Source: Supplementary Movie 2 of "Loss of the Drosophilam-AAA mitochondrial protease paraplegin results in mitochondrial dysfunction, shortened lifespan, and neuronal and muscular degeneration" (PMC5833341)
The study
The authors use CRISPR/Cas9 to replace the whole SPG7 coding sequence in Drosophila with a DsRed marker, giving the allele SPG7del, and compare these flies with w1118 controls. Human SPG7 mutations cause hereditary spastic paraplegia, a disease of long axons.

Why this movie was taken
It is the SPG7del example for the study of mitochondrial transport in axons; Supplementary Movie 1 is the w1118 control. A third-instar larva was pinned, opened along the dorsal midline and cleared of internal organs, and a segmental nerve was filmed by confocal microscopy (60x water immersion lens). Mitochondria carry GFP (green; UAS-MITO-GFP driven by CCAP-Gal4). One axon was analysed per larva. Single panel. Stated rate: one frame per 3.25 s for 100 frames; the printed clock runs from 00:00 to 05:21, which fits minutes:seconds although labelled "s". Some frames of the file are repeats. Scale bar 10 µm. In the paper's kymographs anterograde is left to right; the movie's own orientation is not stated.

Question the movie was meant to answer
How do mitochondria behave in an axon without SPG7: which ones move, in which direction, how fast, and with what pauses?

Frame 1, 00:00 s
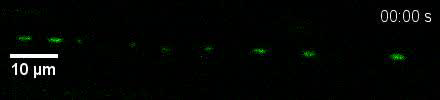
A single peptidergic (CCAP) axon in a larval segmental nerve is probably what we are following here, since CCAP-Gal4 labels only a few neurons and the mitochondria lie in single file along one gently sloping path. In fly motor axons, microtubules point their plus ends toward the terminal; kinesin-1, coupled through Milton and Miro, carries mitochondria outward, dynein brings them back toward the cell body, and many stay parked as local suppliers of ATP and calcium buffering. Paraplegin works inside the organelle, as a subunit of the inner-membrane m-AAA protease that helps control protein quality. It is not a motor, so any transport defect in SPG7del would probably be indirect, for example through poor energy supply or altered docking.

At the start, roughly nine GFP-marked mitochondria are spread over nearly 80 µm of axon, separated by gaps of about 5 to 19 µm. The brighter ones are short rods about 3 µm long, aligned with the axon, so this stretch is neither empty nor jammed with clumps. Several are dimmer and smaller, either because they are smaller organelles or because they lie out of focus. One frame cannot separate parked from travelling mitochondria, nor reveal which end leads to the cell body.

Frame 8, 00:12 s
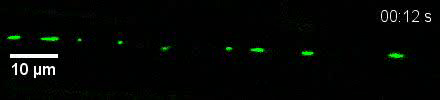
Motors are now moving mitochondria both ways along this axon, so bidirectional transport persists without paraplegin, at least here. A small mitochondrion, sixth from the end with the close pair, runs about 4 µm away from that end at a fairly steady 0.3 µm/s, nearing a stationary rod. The fourth goes the opposite way, covering nearly 2 µm in the first 3 s, then slowing to a creep. The outermost of the pair also heads outward, about 2 µm, mostly after 3 s. Its partner's leading end advances more than its trailing end, so it is probably being stretched by motors pulling at the front.

The other five barely shift, so tissue drift cannot explain the opposing runs; they are probably docked or caught in a pause. Opposite directions fit kinesin-1 and dynein on shared, similarly oriented microtubules, but which is which depends on the axon's unstated orientation. All the mitochondria look brighter together, which is probably focus or image encoding rather than new GFP.

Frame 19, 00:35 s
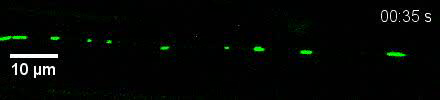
Motors have pulled the stretched partner of the outer pair apart: it lengthens to about 4.5 µm, then a gap opens by 19 s. The 3 µm front piece runs off at about 0.25 µm/s, slowing midway, until it touches the outermost mitochondrion, while the shorter rear piece stays put. This is either fission under tension or two overlapping mitochondria separating; a matrix marker cannot tell which.

The sixth mitochondrion keeps moving until it reaches the stationary rod by 22 s, as a small fragment emerges from that rod to meet it. After a pause, a small body leaves the way the sixth had come, first at roughly 0.7 µm/s, then slower, and the rod is left thicker. Passing, reversal or brief fusion with exchange could all explain this.

The third mitochondrion sets off after 25 s toward the fourth, which also resumes moving, so the third had been paused, not permanently docked. The fifth, eighth and ninth remain parked.

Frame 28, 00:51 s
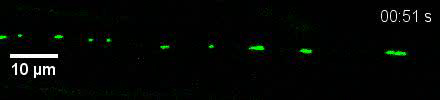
Motors are working in bursts here, with long pauses between. The outermost mitochondrion slides out of the filmed stretch by 45 s. The 3 µm front piece behind it creeps until then, then runs the same way at up to about 0.6 µm/s. By 48 s a small body lies where its tail had been, and it stays there as the gap opens. This is either a fragment pinched off under tension or a small mitochondrion previously hidden by overlap. The old rear piece, stationary until now, shifts about 0.7 µm the opposite way, mostly after 45 s, so it is not permanently docked.

The small body that left the thick rod covers just over 2 µm between 38 and 42 s, about 0.7 µm/s, then stalls. By 51 s the rod extends roughly 1 µm toward it, probably as motors pull one end while the other stays anchored. The third and fourth mitochondria only jitter, short of contact; the fifth, eighth and ninth stay parked.

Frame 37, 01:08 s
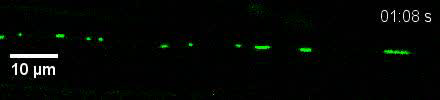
Motors have separated a small mitochondrion from the thick rod that the sixth had joined. The rod's thin end stretches it to about 4 µm by 55 s. By 58 s a fragment stands clear and creeps outward at about 0.13 µm/s. The rod shortens as it leaves, then extends about 1 µm the opposite way. At 1:04 the rod shows a narrow gap, gone by 1:08. This hints that it is several touching or overlapping mitochondria rather than one organelle dividing, though fission remains possible.

The earlier small body resumes outward travel, covering about 4 µm in steps with pauses; its stall was temporary. The fourth, after about 10 s of jitter, jumps 1.6 µm toward the third within 3 s and stops, as if motors engaged only briefly.

The ninth is anchored but not inert: its outer end stays put while its inner end spreads, taking it from about 4.4 to over 5 µm, after roughly 3 µm early on. One organelle being drawn out or two sliding apart would look alike.

The front piece leaves almost completely by 55 s, but GFP reappears at that edge by 1:04: either it reversed or another mitochondrion arrived. The old rear piece, the small body beside it, and the fifth and eighth stay essentially parked.

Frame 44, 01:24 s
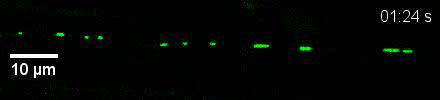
Motors briefly pull the fragment from the thick rod into a fast run: after creeping until 1:11, it covers about 4 µm by 1:17, at roughly 0.6 µm/s, then slows to short steps. The earlier small body, travelling the same way, advances about 1.2 µm and stops by 1:14. One accelerates while the other stalls on the same path, so control is probably local to each organelle (motor engagement or anchoring) rather than an axon-wide energy failure. "Outward" in these notes means only toward the end with the original close pair; it may be anterograde or retrograde.

The ninth, so far parked, develops a notch by 1:17 and a clear gap by 1:24, leaving pieces about 3.5 and 2 µm long. The shorter one shifts roughly 0.5 µm away, so either a docked mitochondrion divides or two lying end to end part.

The mitochondrion at the edge dwindles and is gone by 1:24, probably resuming its exit. The rest stay essentially parked.

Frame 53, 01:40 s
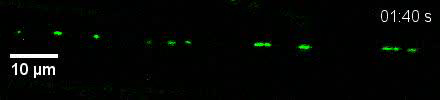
Mitochondria on this axon meet and part again, and the long-parked fifth turns out to be movable. The earlier small body resumes its outward run, reaching the fifth by 1:30; at 1:34 the two form one compact outline. By 1:37 a dim body emerges on the far side, then covers over 2 µm by 1:40, roughly 0.7 µm/s. What remains shifts about 1.5 µm the other way. The simplest reading is that the small body passed the fifth as opposing motors pulled the fifth loose; brief fusion with exchange, or fission, could look similar.

The fragment from the thick rod runs outward at 0.4-0.5 µm/s until 1:34, then slows, for about 5 µm in all. The third covers about 1 µm toward the fourth by 1:27; by 1:30 their outlines join, and from 1:34 they form one compact spot, either fused or overlapping.

The ninth's shorter piece moves slightly farther off, so it is now clearly separate. The thick rod shows a notch again from 1:37. The eighth and the old rear piece barely move.

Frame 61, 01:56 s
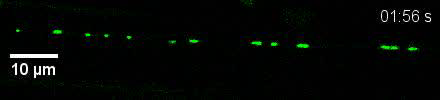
Travelling mitochondria repeatedly meet on this axon and then separate, which fits organelles with a persistent direction passing each other. The compact spot made by the third and fourth splits by 1:47. One body goes outward, about 2 µm in all, while the other moves about 2 µm the opposite way and stops. These are the headings they had before meeting, so overlap now looks likelier than lasting fusion, though brief fusion remains possible.

The fifth, freed from its long docking, keeps moving inward at about 0.3 µm/s and merges in outline with the paused thick-rod fragment by 1:47. By 1:53 a small body emerges on the outward side and covers about 1.3 µm in 3 s, probably the fragment resuming its run. Ahead of it, the dim body travels about 4 µm outward, stalling around 1:50.

The thick rod's notch opens into a lasting gap, and its shorter piece moves inward, perhaps the sixth continuing its original journey; fission is the alternative. The old rear piece, eighth and both ninth pieces stay parked.

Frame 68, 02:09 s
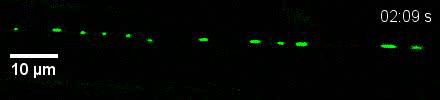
Motors carry the fifth mitochondrion and the thick-rod fragment apart in opposite directions, which strengthens the view that they passed each other rather than fused permanently. Each keeps its earlier heading. The fragment covers about 4.7 µm outward, in short steps until 2:06, then roughly 2.3 µm in the last 3 s (about 0.7 µm/s), ending about 4.5 µm short of the stalled dim body. The fifth first slips about 0.6 µm outward and pauses, then resumes inward after 2:03 at about 0.4 µm/s. The slip could reflect opposing motors competing or elastic recoil of an anchor.

The thick rod's shorter piece only jitters until 2:06, then moves about 1.3 µm inward toward the eighth, so its stop was a pause. The outward body from the third–fourth encounter slows to a halt after about 1 µm. The ninth's shorter piece creeps up to 1 µm inward, so it is not firmly docked. The remaining mitochondria stay essentially parked.

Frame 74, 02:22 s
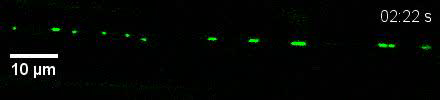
Motors bring the thick rod's shorter piece to the eighth mitochondrion, long parked. The piece waits until 2:13, moves about 1.8 µm inward in 3 s (roughly 0.6 µm/s), and by 2:19 the two form one outline about 3.2 µm long. Earlier meetings here mostly ended in separation, so this may be another overlap, but fusion is possible; whether a body emerges on the inward side will help decide.

Other pauses also prove temporary. The fifth barely moves until 2:19, then goes about 1.4 µm inward. The outward third–fourth body advances about 0.8 µm, rests, then moves another 1.1 µm. The fragment creeps about 1.3 µm outward, while the dim body stays stalled.

The ninth's shorter piece covers nearly 2 µm inward by 2:16, then stops, so it is now clearly a motor-driven traveller. The longer piece lengthens slightly outward and shows a fluctuating notch that becomes a narrow gap by 2:22. It is probably dividing, or is two mitochondria lying end to end; the gap may not last.

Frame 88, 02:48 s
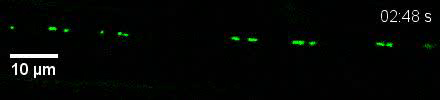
Motors probably carry the thick rod's shorter piece past the eighth mitochondrion, the outcome the previous note was waiting for. Their joint outline lengthens inward by 2:45, and by 2:48 a small body stands clear on the inward side, leaving the eighth in place. Passing is therefore the simplest reading, although fusion followed by fission would look the same with a matrix marker.

The fifth travels nearly 5 µm inward in two bursts, about 0.5 µm/s until 2:26 and 0.3 µm/s between 2:39 and 2:45, with slow creeping between. It halts just short of the remaining thick rod.

The dim body briefly reactivates, moving over 1 µm outward by 2:26, then stalls again. The fragment follows more steadily and touches it by 2:45. The outward third–fourth body is nearly still until 2:39, then approaches the parked old rear piece. Small common drift accounts for most other shifts; the ninth's gap comes and goes, so its division remains unproven.

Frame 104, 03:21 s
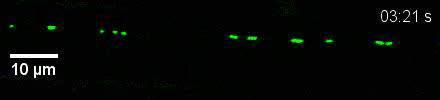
Motors carry the thick rod's shorter piece about 3.5 µm inward from the eighth mitochondrion, which stays parked with its shape almost unchanged. This strengthens the passing interpretation, though fusion followed by fission is not excluded. The piece advances in steps with rests, averaging only 0.1 µm/s, so pauses rather than a uniformly slow motor probably limit its progress.

The outward third–fourth body covers about 1.5 µm by 3:05, hesitates beside the old rear piece, then joins its outline by 3:21. This is either fusion or the start of another overlap; a body emerging on the outward side would favour passing. The dim body separates from the fragment, moving almost 1 µm outward between 2:58 and 3:05 before stalling again, so their contact was transient.

The ninth's shorter piece shifts over 1 µm inward, lingers at the edge, and is out of view by 3:21. The fifth remains paused short of the thick rod, and the ninth's longer piece keeps its notch without separating.

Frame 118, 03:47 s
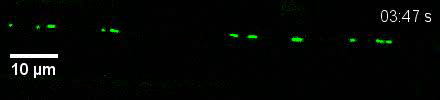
Motors probably carry the outward third-fourth body past the old rear piece, the outcome the last note said would favour passing. A small body emerges on the outward side by 3:34, moves about 0.6 µm by 3:37, then slows to a creep roughly 2.7 µm from the old rear piece, which stays put and keeps its size. Fusion followed by fission is still not excluded.

The thick rod's shorter piece now runs inward with fewer rests, covering nearly 5 µm toward the ninth at about 0.2 µm/s on average, fastest (about 0.3 µm/s) in the last 3 s. That is about twice its earlier average, so the same organelle can speed up, which fits variable motor engagement or anchoring rather than a fixed limit.

The fragment, still until 3:37, closes on the stalled dim body and rejoins its outline by 3:44, renewing a contact that was brief before. The fifth, thick rod and eighth stay parked; the ninth's longer piece remains notched but undivided.

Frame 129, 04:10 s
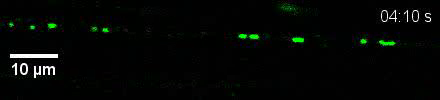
Motors probably carry the overlapping fragment and dim body onward into a third mitochondrion: the inward body from the third-fourth encounter, parked there since about 1:56. The pair moves about 1 µm outward by 3:53, and at 3:57 all three share one outline about 2 µm long. By 4:03 three bodies stand in line, the leading one nearly 2 µm beyond the parked body. By 4:10 the trailing one has closed onto the parked body, leaving two outlines. The parked body barely changes position, so the leader has probably passed it. Which member of the pair leads cannot be told, and brief fusion with exchange would look similar.

The fifth, paused for over a minute, restarts after 3:57 and creeps about 1.6 µm inward, almost touching the thick rod. The outward third-fourth body moves about 1 µm outward by 3:53, then slows to a stall. The thick rod's shorter piece covers nearly 2 µm inward at under 0.1 µm/s, losing its recent speed, so that acceleration was temporary.

The ninth's notch fills in by 4:10 at almost unchanged length, further weakening the case for division, though brighter signal may mask the notch. The eighth and the old rear piece remain parked.

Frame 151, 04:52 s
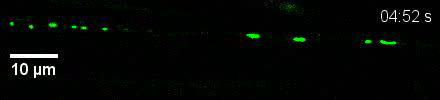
Motors probably bring the fifth mitochondrion fully onto the remaining thick rod: by 4:16 the gap closes, and the pair, which had spanned about 4.6 µm, forms a single outline near 3 µm. The outline holds to 4:52, with nothing emerging inward. That persistence makes fusion more plausible than before, but a parked overlap would look the same.

The trailing member of the fragment-dim body pair emerges outward from the parked third-fourth body by 4:16. That body stays in place, so both travellers have probably passed it in turn. The leader advances about 1.5 µm outward by 4:16, then soon stalls; the follower slowly catches it, joining its outline by 4:29 and fully overlapping it by 4:39. The outline stretches at 4:42, and by 4:52 one body lies about 2 µm ahead, either through overtaking or because the leader resumed.

The thick rod's shorter piece creeps about 0.8 µm inward by 4:19, rests until 4:35, then advances about 1.2 µm and almost touches the ninth at 4:42, before slipping back nearly 1 µm. Because the ninth barely shifts, this is a real reversal, probably competing motors or elastic recoil. The other mitochondria stay essentially parked.

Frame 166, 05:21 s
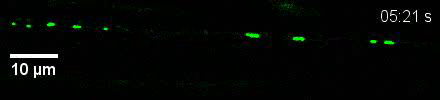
By the end of the recording motors produce only short movements here, and several mitochondria stall or retreat. The thick rod's shorter piece moves about 1 µm back inward by 4:55, recovering its earlier slip, then stalls just short of the ninth. The ninth opens a gap at 5:02 and 5:08 that closes again by 5:11, and its length swings from about 3.7 to 2 µm. Two mitochondria sliding over each other would explain this better than division, though reshaping of one organelle remains possible.

In the pair that passed the parked third-fourth body, the leader drifts about 0.5 µm inward by 5:08, as competing motors or elastic recoil might produce. Its follower then moves about 1 µm outward, and their outlines join by 5:11-5:15, so the separation was temporary and mainly the follower closes it. The fifth and thick rod still share one outline after about a minute, keeping fusion plausible but unproven. The rest shift by 0.6 µm or less.

Overall, this SPG7del axon sustains bidirectional, pause-rich transport. Only comparison with controls can show whether it is impaired.

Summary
In this SPG7del axon, probably a single CCAP neuron process, opposing motors (presumably kinesin-1 and dynein) move small mitochondria both ways past others that stay docked. About nine mitochondria were spaced along nearly 80 µm at 00:00. By 00:12 some were running in opposite directions while their neighbours held still. Between about 00:16 and 01:24 the outer pair's partner, the thick rod and the ninth each separated into pieces, through either fission or parting of overlapping organelles. The fifth, long parked, was reached by a small body at 01:30 and came loose by 01:37, then travelled inward. Meetings usually ended in separation with headings kept: the third and fourth (01:30–01:47), the thick rod's shorter piece at the eighth (02:19–02:48), and the fragment–dim body pair at the parked third–fourth body (03:53–04:16). Passing is the simplest reading, but in wild-type larval motor axons stationary and moving mitochondria do fuse and divide, at about 0.05 events per mitochondrion per minute [PMC4705540], so a few real exchanges are possible. In the last minute most movements were short, with stalls and slips backward. The fifth stayed in one outline with the thick rod from 04:16, possibly fused. The eighth and the old rear piece remained essentially parked throughout.

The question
The movie answers this partly. Mitochondria move both ways without SPG7: the thick-rod fragment went about 24 µm outward (01:08–03:21), and the thick rod's shorter piece about 19 µm inward (02:09–05:21). Runs reach 0.6–0.7 µm/s, but those journeys average only about 0.2 and 0.1 µm/s, because pauses last from seconds to over a minute. Small bodies travel most; larger ones mostly stay docked, as in wild-type larval axons [PMC4705540]. The w1118 control movie also shows docked mitochondria with traffic both ways, and its long-distance travellers cover about 40–60 µm at a similar average of 0.2 µm/s. Anterograde and retrograde cannot be assigned, since the movie's orientation is unstated. Overlaps obscure some identities, and sampling every 3.25 s hides brief events. One axon of each genotype cannot show impairment.

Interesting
First, opposing departures leave a stretch of nearly 30 µm without clearly visible mitochondria by 05:21, with no arrivals refilling it. This could leave local ATP supply and calcium buffering short. The gap is clear, though dim mitochondria may be missed; its importance is a guess. Longer filming with ATP and calcium sensors, in mutants and controls, would test it.

Second, the fifth left its dock during an encounter at 01:30–01:37. Passing traffic might dislodge anchored mitochondria, or the timing may be chance; confidence is low, because the eighth, the old rear piece and the parked third–fourth body all stayed put after similar encounters. Photoactivating single mitochondria and comparing departure rates with and without encounters would separate these, and would also distinguish passing from fusion.

Third, movement became shorter late in the recording: steps over 0.6 µm between samples fell from about 15% of tracked steps in the first minute to 2% in the last, while the control fell only from about 11% to 8–9%. Two travellers here had by then reached other mitochondria (the fifth at the thick rod, the shorter piece at the ninth), so local obstruction is one explanation; declining preparation health, light damage, falling energy or chance are others. Confidence is moderate in the slowing, low in its cause. Varying light dose and time since dissection in both genotypes, alongside a membrane-potential dye, would test this.

